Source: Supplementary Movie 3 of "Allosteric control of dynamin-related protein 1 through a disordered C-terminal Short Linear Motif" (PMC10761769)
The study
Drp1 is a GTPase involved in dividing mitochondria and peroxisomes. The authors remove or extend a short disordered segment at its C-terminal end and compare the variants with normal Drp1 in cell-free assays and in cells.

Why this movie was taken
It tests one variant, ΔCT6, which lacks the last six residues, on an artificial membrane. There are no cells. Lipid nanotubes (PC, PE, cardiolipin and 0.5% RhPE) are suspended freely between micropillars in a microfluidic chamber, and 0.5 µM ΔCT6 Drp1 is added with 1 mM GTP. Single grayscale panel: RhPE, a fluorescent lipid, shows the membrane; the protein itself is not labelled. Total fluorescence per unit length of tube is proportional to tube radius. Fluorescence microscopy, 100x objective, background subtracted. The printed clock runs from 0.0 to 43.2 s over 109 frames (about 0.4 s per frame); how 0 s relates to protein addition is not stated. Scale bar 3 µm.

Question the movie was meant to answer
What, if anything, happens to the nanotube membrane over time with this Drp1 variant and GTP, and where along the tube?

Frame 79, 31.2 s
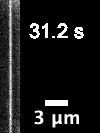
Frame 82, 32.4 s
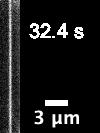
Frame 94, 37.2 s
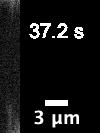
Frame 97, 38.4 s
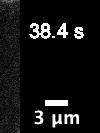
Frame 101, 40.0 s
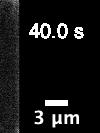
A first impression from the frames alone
ΔCT6 with GTP probably narrows the nanotube at one site over about 3 s and cuts it there. Seen in frames: RhPE stays a continuous line until 36.4 s. The averaged profiles in the notes put the local dip at about 15% until 33.2 s, about 30% at 34.4 s and nearly 40% by 36.0-36.4 s. At 36.8 s the line is faintest around the same site, and at 37.2 s the sharp line is gone. It does not return by 43.2 s. Established knowledge: RhPE signal per length follows radius, and dynamin-family collars constrict and cut such tubes. Inference: the last six residues are not essential for constriction and fission of this membrane, and their loss may even make fission easier. The protein is unlabelled and this is one tube.

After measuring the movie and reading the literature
Shortened Drp1 pinches and cuts membrane tube
In one artificial membrane tube given GTP and a mitochondrial-division protein lacking its last six residues, a single narrow spot dimmed further over about three seconds and the tube then broke there, an outcome the authors already show and count (10 of 95 tubes).

What cannot be tested comes first. The protein is unlabelled, there is one tube, and no movie lacks protein or GTP. So this movie shows where and how the tube broke, not why.

The question was what Drp1 lacking its last six residues does to a bare thin tube with GTP. The first reader saw one spot fade and the tube vanish. That is real. The whole-tube signal is steady until 36.4 s, so there is no bleaching or general thinning. At one point the signal falls from about 16% below its neighbours to 28% at 34.4 s and 40% at 36.4 s, about eight times the noise, and nowhere else does this happen. At 36.8 s half the signal is missing in a broad zone centred on that point, probably the break caught during one exposure. At 37.2 s only blur at the two ends remains.

Two measurements narrow the reader's account. The site did not form in 3 s: it is the strongest dip on the tube from the first frames, and it moves about 3 px before the final change. And although the dip gets deeper, the total missing signal rises little (about 1.15 to 1.5-1.7, with a spread of 0.5 elsewhere). The neck may have narrowed, lengthened or simply stopped moving; optics cannot tell.

The other movies fit. Delta-CT4, CT+ and normal Drp1 with GIPC-1 all show dips and lose the tube (3 of 4 movies); normal Drp1 alone constricts deeply and the tube survives 390 s. In the Delta-CT4 movie I could not place the cut at a dip.

The paper already reports the finding. Its text says both shortened variants cut only the thinnest tubes after a barely detectable constriction. Fig. 4a shows the dark line and the retracting ends. Fig. 4b counts 10 cut tubes of 95 for Delta-CT6, 3 of 96 for normal Drp1 and 41 of 115 for Delta-CT4. So the six residues are not needed to cut thin bare tubes. That losing them helps is borderline (p=0.049, unmatched for radius), most Delta-CT6 tubes were not cut (85 of 95), and the variant is impaired in cells. Full-length Drp1 cutting bare tubes was published in 2018 (PMC6286342).

What is left as new is small: the timing and movement of one dip on one tube. The reader read the movie correctly, and the result is the authors' own.

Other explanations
1. Spontaneous or light-induced rupture, perhaps at a pre-existing weak spot (0.08). For: no no-protein or no-GTP movie; the dip was there from the first frame; the total missing signal hardly rises. Against: WT tubes in the same assay rarely break (3/96; 0 on average in the WT bar of Supplementary Fig. 8, 154 tubes).
2. Tube left focus or field (0.02). Against: loss runs from the middle out, no lateral shift beforehand, no return, and the paper's strip shows two retracting ends.
3. Dip is noise or fixed pattern (0.01). Against: z about 8 late; strongest site on the tube throughout; it moves by 3 px while other dark bands stay.
4. Break began elsewhere (0.05, overlapping). Against: fitted centre within about 1 px of the dip; chance about 4%.

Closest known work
PMC10761769 (source, opened): same movie, same conclusion, population counts and kymograph; it does not measure dip depth or position over time. PMC10371074 (preprint, opened by passages): same finding for Delta-CT4/6, with the counts there at 2 uM. PMC6286342 (opened by passages): full-length Drp1 alone constricts and cuts supported tubes up to 200-250 nm radius and needs GTPase activity; differs in protein and tube type and conflicts with rare WT cutting here. PMC13534707 (yeast Vps1, abstract only): constriction and fission by another family member. Left as new: only the measured timing and movement of one dip on one tube.

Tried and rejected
Bleaching, lateral drift, repeated frames: rejected. General thinning: rejected. Noise dip: rejected. My first view that the early dip was near noise: revised after a matched search over all sites put it first. A first smoothing (sigma 2.5 px, baseline-normalised) hid the dip until about frame 90 because the filter was too wide and the baseline contained the dip. Growth in total missing signal: not established. Locating the Delta-CT4 cut: not possible.

